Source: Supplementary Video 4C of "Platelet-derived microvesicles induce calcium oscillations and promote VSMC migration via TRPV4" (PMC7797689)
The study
The authors ask how microvesicles released by collagen I-activated rat platelets (PMVs) affect migration and cytoplasmic calcium in vascular smooth muscle cells cultured from rat thoracic aorta, using calcium imaging, channel blockers and siRNA.

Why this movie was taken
It belongs to a set of three testing calcium channel blockers. Cells were serum-starved for 6 h, pre-incubated for 20 min with a drug or solvent, then given PMVs. The pre-treatment here is unsure: the supplement's list says 4C is the DMSO solvent control, while the main text says it is nifedipine (10 µM, L-type calcium channel blocker). The cell carries a FRET calcium biosensor (ECFP/YPet). The single panel is a FRET/ECFP ratio map: hot colours mean a high ratio (high calcium), cold colours a low ratio. Images were taken every 30 s according to the methods; the frame when PMVs were added is not given. No clock or scale bar is visible in the supplied frames.

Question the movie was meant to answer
Does the cell's cytoplasmic calcium change over time around PMV addition under this pre-treatment, and if so, when and where?

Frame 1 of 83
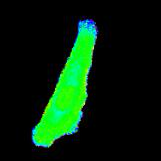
This is a single vascular smooth muscle cell from rat aorta, spindle-shaped with one narrow end and one broad, spread end. It keeps cytoplasmic calcium far below extracellular levels by pumping it out and into the sarcoplasmic reticulum. In such cells calcium can rise through L-type and other plasma membrane channels or by release from that store, and the rise drives contraction and helps regulate migration. When the ECFP/YPet biosensor binds calcium, its FRET/ECFP ratio increases. The experiment asks whether microvesicles from collagen-activated platelets raise calcium in this cell, after either DMSO or nifedipine; the sources disagree, so a response, or its absence, cannot yet be credited to L-type channels.

For now the cell appears to be at rest: the ratio is intermediate and nearly even along its length, with no hot spot or wave, though one frame cannot exclude slow change and the ratio is not an absolute concentration. Two slightly lower patches flank an oval of slightly higher ratio in the cell body, probably the nucleus with organelle-rich cytoplasm at its poles. The narrow tip and the margins of the broad end read lowest, but these are probably thin lamellae where weak fluorescence makes the ratio unreliable.

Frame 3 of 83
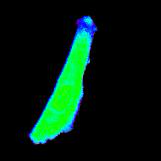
The cell holds its bulk cytoplasmic calcium steady over this minute or so (at 30 s per frame): the ratio through the cell body stays intermediate, and no hot spot or wave starts from either end. Whether PMVs have been added yet is unknown, so this may simply be baseline, with pumps and leak still in balance.

The edges do change. The narrow tip reads higher and then clearly lower, and by now a low-ratio rim lines both flanks. A calcium fall confined to a thin rim on both sides at once is unlikely, because calcium mixes across so narrow a cell within seconds. A shift in focus, or in the alignment of the two channels where the cell is thin, probably explains the rim, and the tip's swings support treating its ratio as unreliable.

The ends also change outline slightly, which may be small lamellar protrusion and retraction, but this is too brief to call migration. The oval stays distinct with a low-ratio arc along one border, consistent with a nucleus.

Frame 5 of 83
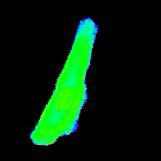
The cell still keeps its cytoplasmic calcium close to the resting level over this further minute. At most the ratio creeps up slightly, most visibly over the probable nucleus, which now stands out a little more from the lower-ratio cytoplasm at its poles. Calcium passes readily through nuclear pores, so a real rise should appear in both compartments. This step is too small to separate from biosensor drift or noise, and no wave or hot spot accompanies it.

The narrow tip returns toward the body's ratio, again without a calcium front spreading into the cell. The low rim has gone from one flank but persists on the other. Opposite edges diverging like this favours misalignment of the two channels, perhaps as the cell shifts between exposures, over membrane-local calcium entry.

The broad end's margin is remodelled into a rounded lobe beside a shallow notch, probably lamellar protrusion and retraction, with no net advance evident. None of this yet shows a PMV response or a drug effect.

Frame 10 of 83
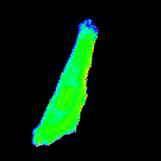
The cell still holds its bulk cytoplasmic calcium near rest over about 2.5 minutes, with no wave or sustained rise. The faint increase over the probable nucleus has not built up: the oval is no higher than before, so that creep was probably noise. If PMVs are already present, they have not yet triggered a global rise; 30 s sampling could miss a brief transient.

The high ratio now along one flank is unlikely to be calcium entry. It swapped to the opposite flank one frame earlier, and each time the facing edge read low, as expected from channel misalignment.

The broad end remodels its margin more clearly. A thin fringe at its corner disappears within about a minute, the rounded lobe narrows, and the notch gives way to a straighter edge. Local lamellar retraction and refilling, probably actin-driven, would explain this without a measurable calcium change. The narrow tip has read low for several frames, but no fall spreads into the body, so thin, dim cytoplasm remains the likelier cause.

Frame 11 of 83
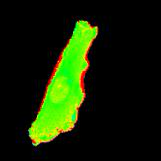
The cell cannot be read as having responded yet: frame 11 shows a higher ratio along its whole length and in the probable nucleus, but it does not continue smoothly from frame 10. Outlines of the cell in frames 9 and 10 overlap by about 95%; frames 10 and 11 overlap by only 72%, and still only 85% after allowing for a sideways shift. Position, flanks, both ends and nuclear detail all change at once, which is more remodelling than this cell has shown in 30 s. The companion recording 4A also has an image out of sequence at frame 11, so this one is probably misplaced too, and its modest step in ratio should not be counted as an early calcium rise.

Taken as a picture of this cell at some other time, frame 11 still helps with anatomy. The oval contains a small round inclusion, possibly a nucleolus, strengthening its identification as the nucleus. One flank has two inward curves separated by a projecting point, a shape that actomyosin tension between retained adhesions could produce. The high ratio confined to both flanks is probably optical, because free calcium should spread inward within seconds.

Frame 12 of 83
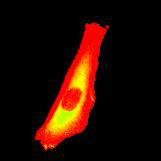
The cell is now in a large global calcium rise: between frame 10 and this frame the biosensor ratio goes from intermediate to the top of the scale along its length and across the nucleus. Frame 11 shares neither outline nor position with either, so frame 10 is the fair comparison. The cell is displaced from frame 10 but keeps its smooth flank and length. Companion recordings 4A, 4B and 3C also break just before frame 12, so imaging probably paused here for PMV addition. PMVs are therefore the probable trigger, although the addition is not marked and disturbance of the medium could contribute. The pause is of unknown length, so the rise need not have taken 30 s. Rapid entry, store release or both would explain it; the site of origin is missed and saturation hides the peak.

Cytoplasm at both nuclear poles rises less. A wave entering from the edge should not skip it yet fill the nucleus, and these patches already read lower at rest. Organelle-rich cytoplasm may buffer calcium through store or mitochondrial uptake, or its autofluorescence may dilute the ratio.

The cell has not shortened, so contraction is not evident. If it received nifedipine, L-type channels are not essential for this rise; if DMSO, their role remains untested.

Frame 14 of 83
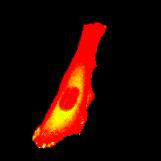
The cell keeps its cytoplasmic calcium high for about another minute, so the rise has outlasted a single sample and is unlikely to be a brief refocusing artefact. With the nucleus and periphery saturated, only the perinuclear cytoplasm reports the time course: it climbs further over the first 30 s, then falls partway back at both nuclear poles, still above its level at frame 12. The cell may be passing an early peak as pumps and store uptake oppose entry or release, or calcium may be oscillating; one reversal cannot separate these from fluctuation. Because these patches rise and fall together, they follow the global signal and are not shut off from it.

One flank, smooth at frame 12, now bows inward between projecting points, and the notched broad end becomes rounded. Calcium-activated myosin pulling between adhesions could produce the curved flank, which here appears after the rise, but one such sequence does not show cause and the cell has not shortened. Low-ratio specks at the margins probably mark thin, dim lamellae.

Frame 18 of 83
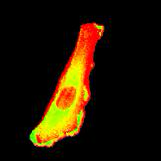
The cell's calcium signal fluctuates while high, then falls sharply, consistent with pumps and store uptake outpacing entry or release. The dip at frame 14 was not the end of the peak: within 30 s the perinuclear cytoplasm climbs nearly to saturation, drops back, recovers slightly, then falls well below its level at frame 14. This could be calcium oscillation, common in vascular smooth muscle, but 30 s sampling cannot resolve its period, and frame-to-frame optical changes remain possible.

The last fall also brings the nucleus just off saturation, so it reaches both compartments. Recovery is partial: the end farther from the nucleus and both flanks still read high. That may mean slower clearance there, though clipping hides how far they fell from their peak. The cell also shifts sideways in this last frame, so the fall needs to persist.

Low-ratio marginal patches become sharper, first around the lobe beside the nucleus and the near end. They rise and fall with the whole cell, favouring dim lamellae over independent calcium domains. No clear shortening accompanies the recovery.

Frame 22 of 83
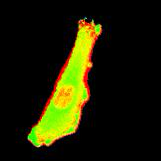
The cell now clears much of its calcium load, so the fall at frame 18 was the start of a real recovery. It first pauses for about a minute, with the far end and nucleus still high, probably because entry or release nearly balances removal. Within the next 30 s the ratio drops through the nucleus, perinuclear cytoplasm and near end. The far end only begins to fall then, and reaches a moderate level one frame later. It may clear more slowly or receive calcium for longer, but a higher, clipped starting level would also delay its visible fall.

The nucleus remains above the surrounding cytoplasm and flickers slightly upward, so recovery is incomplete. The thin high rims persist beside recovered cytoplasm, so they are probably optical, correcting my suggestion of slower clearance along the flanks.

The far end's margin becomes ragged, perhaps by lamellar remodelling, although thin, dim cytoplasm near the detection threshold could look similar. The cell has not clearly shortened.

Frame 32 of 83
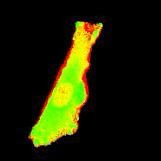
The cell now produces repeated calcium pulses while recovering, so it is oscillating and not simply clearing its load. The far end climbs back almost to saturation at frame 23, and again at frame 26, a pulse that also reaches the nucleus and near end. A weaker pulse builds over frames 28–29, and a small one appears at frame 32. These peaks fall about 1.5 minutes apart and weaken after frame 26; between them, at frames 24, 27 and 31, the ratio drops within 30–60 s. Renewed release or entry, quickly countered by pumps and store uptake, would explain this. Sampling every 30 s could still miss or distort faster oscillations.

Each strong pulse is highest at the far end and grades down through the cytoplasm beyond the nucleus, with the nucleus rising too. Such graded pulses are hard to explain by refocusing. The far end is probably the stronger site of release or entry, though its speckled, thin cytoplasm may exaggerate the ratio and no travelling front is resolved. In other vascular smooth muscle, IP3 receptor release produces repeated calcium waves (PMC3567057); the source here is untested.

The far end's ragged fringe becomes a blunt edge, and a low-ratio lobe widens beside the nucleus, probably lamellar remodelling without overall shortening.

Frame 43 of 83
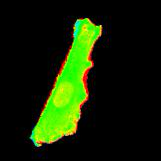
The cell keeps firing calcium pulses, and they are not steadily weakening. At frame 34 the far half saturates with a graded border toward the nucleus, while the near end stays low. By frame 35 the whole cell is back at its quiet level, so the next pulse, building over frames 36–37 and raising both ends and the nucleus, is a new event and not the frame 34 signal spreading. After a small far-end bump at frame 39, a pulse starts at frame 41 and by frame 42 again nearly saturates the far half, about as strongly as at frame 34; it is gone at frame 43. Irregular spacing, one to three minutes, and unequal reach suggest repeated release or entry that sometimes stays mostly at the far end and sometimes involves the whole cell. Each is removed within about 30 s, so pumps and store uptake are working fast.

The quiet level at frames 33, 35 and 43 lies about a fifth of the way from the level before the large rise to the top of the scale. Calcium may have settled higher, but the edges also changed appearance across the recording break, so an optical offset is possible.

A knob swells on one flank by frames 35–38, shrinks to a point by 40 and swells again by 43 between deepening curves. Overall length barely changes.

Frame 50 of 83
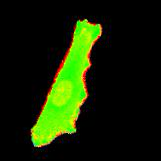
The cell stays near its quiet calcium level and makes one small, brief global rise, so the strong pulses have paused without the response fully stopping. The ratio is slightly raised through frame 45 and lowest at frame 47. It then climbs over two frames to a modest peak at frame 49, clearest in the nucleus but shared by both ends, and mostly falls back 30 s later. No end leads, unlike the far-end pulses at frames 34 and 42. Renewed release or entry, quickly countered by pumps and store uptake, would explain this. The peak is not much larger than frame-to-frame variation, so regular oscillation remains unproven.

The near end's margin changes more steadily: it hollows between two corners, and the adjoining flank then indents, leaving one corner pointed. Actomyosin tension between retained adhesions probably shapes it. The flank knob lasts about three minutes before flattening to a point, having already swollen and shrunk once at the same site. Blebs elsewhere retract over one to two minutes and can repeat (PMC4632591), so a recurrent bleb and an adhesion-held edge both remain possible. Overall length barely changes, so this is local remodelling without clear contraction or migration.

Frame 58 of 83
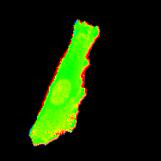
The cell fires another brief calcium pulse, larger than the one at frame 49, so the response is not simply fading. After small fluctuations at frames 51–53, the ratio falls to a low at frame 54, climbs stepwise through frames 55–56, and by frame 57 is clearly raised across the nucleus and cytoplasm; 30 s later it is close to baseline. A rise over about 1.5 minutes followed by a fall within one interval fits gradual renewed release or entry overtaken by pumps and store uptake. Both ends participate, but the nucleus and far half rise about twice as much as the near end, again hinting at stronger release or entry on the far side. No front is resolved. Coming about four minutes after the peak at frame 49, it fits irregular oscillation.

The near end refills its hollowed margin: by frame 53 the pointed corner rounds and the indented flank bulges out, then the hollow straightens. Local lamellar protrusion probably now outweighs tension. This starts before the clear pulse, so that pulse did not trigger it. High-ratio specks behind this edge outlast the pulse, favouring ruffling or unreliable thin-edge ratios over local calcium entry.

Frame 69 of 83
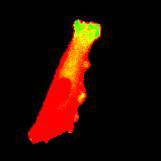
The cell now launches a second large calcium rise, starting from the opposite end to its earlier strong pulses. It first stays near its quiet level for about three minutes, broken by a small, mostly nuclear rise at frame 59, then gives a modest global pulse at frame 65, strongest in the nucleus, and by frame 67 reaches its lowest ratio since the first large rise. At frame 68 the whole cell is raised, most at the near end's margin and in the nucleus. By frame 69 the near half and nucleus saturate, grading through the far half to a much less raised tip. The far end led at frames 23, 26, 34 and 42, so the cell can probably start strong release or entry at either end. A wave still advancing, or weaker release at the far end, would both give this gradient. Smooth muscle calcium waves elsewhere travel at 2–30 µm/s (PMC3567057), so 30 s sampling may catch only part of one.

Refilled stores discharging again could explain the size, although an unrecorded second addition is possible. There is no bodily shift, unlike at frame 12, which makes an optical cause less likely.

The flank knob rounds up again by frames 65–67, before the large rise, and reads lower than the adjoining cytoplasm at frame 69. It may be a bleb or a thin, adhesion-held lobe. Overall length barely changes.

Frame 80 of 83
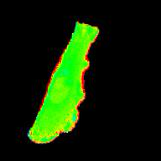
The cell ends its second large calcium rise abruptly, but not before the signal reaches the far tip. At frame 70 the far tip is higher than at frame 69 while the near half and nucleus have begun to fall, so the rise spreads or is re-released toward the far end as the near end recovers. By frame 71 the whole cell, nucleus included, is back at its quiet level. The first large rise held near saturation for at least 2.5 minutes and cleared in steps interrupted by new pulses, so removal can be fast and that earlier plateau probably needed continued entry or release. This rise looks more like one discharge that pumps and store uptake quickly reversed.

About three minutes after frame 69, a small global pulse builds over frames 74–75, clearest in the nucleus and near end, and fades within 30 s. A still smaller rise at frame 77 is close to frame-to-frame variation. Both fit continuing irregular activity at low amplitude.

The near end then pushes out a smooth, rounded margin with a low-ratio fringe, probably a thin, actin-driven lamella replacing its ragged edge. Calcium might promote this, but similar refilling preceded an earlier pulse. The cell neither shortens clearly nor migrates.

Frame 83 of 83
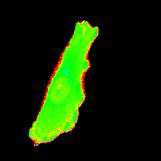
The cell ends the recording at the quiet calcium level it has held between pulses, with pumps and leak roughly in balance: over the last 1.5 minutes the ratio stays nearly constant in both halves, and the nucleus stands only slightly above it without a pulse. The level remains above that of frames 1–10, by about a fifth of the range to the top of the scale. Calcium may not have fully returned to rest, though the change in optics across the recording break could also raise the ratio. Earlier pauses between strong pulses were longer than this, so the quiet does not show that the oscillation has stopped.

The margins keep remodelling at this low calcium. At the near end, the notch between two lobes fills into a slanting edge while the rounded front turns angular and ends in a small point, perhaps a retraction fibre or retained adhesion. The far end's blunt edge becomes notched between a bulge and a corner. Local actin protrusion and tension probably suffice without a fresh global rise, and no net migration follows.

Overall, this cell shows two large rises with repeated, irregular pulses between them, several strong at the far end. If it received nifedipine, L-type channels are not essential; if DMSO, this is the unblocked response. PMVs as the trigger remain probable, not shown.

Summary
Vascular smooth muscle cells keep cytoplasmic calcium low by pumping it out and into the sarcoplasmic reticulum. Membrane entry or store release raises it, and the biosensor ratio follows. This cell rests for frames 1–10 (4.5 min at 30 s per frame). After a break of unknown length, frame 12 shows a large global rise, still climbing at frame 13. It stays near saturation to frame 17, then falls in steps. Clear pulses peak at frames 23, 26, 29, 34, 37, 42, 49, 57 and 65, about 1–4 min apart; those at 23, 26, 34 and 42 nearly saturate the far end. A second large rise starts at frame 68 and peaks in the near half at 69, 28.5 min after frame 12. It raises the far tip further at frame 70 and is gone at 71. A small pulse follows at frames 74–75. The quiet level after the first rise stays above that of frames 1–10. Margins remodel throughout, without clear shortening or migration.

Frame 11 fits neither frame 10 nor 12 but matches frame 83 (outlines overlap 96%). Video 4A has the same mismatch, its frame 11 matching its last. It is probably a misplaced late frame, so its ratio and scalloped flank do not precede the rise.

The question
Partly answered. Calcium clearly changes: quiet in frames 1–10, a rise throughout cell and nucleus at frame 12, then pulses to frame 75. The body shifts between frames 10 and 12, and videos 4A, 4B and 3C also break just before frame 12, so PMVs were probably added there. The addition is not marked, and the videos listed as PMVs (2A) and medium alone (2B) look swapped: 2B has the large rise. An effect of adding medium therefore cannot be excluded. Saturation hides peaks, and the break hides where the first rise began. 4A shows a smaller, shorter rise and 4B very little, so 4C would fit the supplement's DMSO control, but one cell each cannot settle the label. If this is nifedipine, L-type channels are not essential; if DMSO, it is the unblocked response.

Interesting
1. The cell concentrates calcium rises at opposite ends at different times: far end at frames 23, 26, 34 and 42, near end at 68–69. More than one site may start release or entry. Confidence: high for the gradients, low for their origin. Test with subsecond imaging and local uncaging of IP3, which opens store channels.

2. The first large rise stays near saturation for at least 2.5 min and reaches a first clear low only by frame 24 (6 min), interrupted by a pulse; the second collapses within about a minute of its peak. Sustained entry may support the first and store discharge the second. Confidence: moderate for the timing, low for the mechanism, since an unrecorded addition is possible. Test by removing external calcium, blocking store-operated entry, or emptying stores with thapsigargin.

3. The nucleus reads above the perinuclear cytoplasm even at rest, and often shows pulses most clearly. In HeLa cells, nuclear and cytosolic calcium measured with matched sensors were similar (PMC8467696), so biosensor environment or organelle autofluorescence is a serious alternative to nuclear amplification. Confidence: high for the ratio difference, low for its meaning. Test with nuclear-targeted and calcium-insensitive biosensors, calibrated in each compartment.

4. The ratio between pulses stays about a fifth of the way from the initial level to the top of the scale until the end. Calcium may settle at a new balance, or the change in edge appearance across the break, also seen in 4A, may mark an optical offset. Confidence: high for the ratio, low for its meaning. Test with a calcium-insensitive biosensor across the same break.

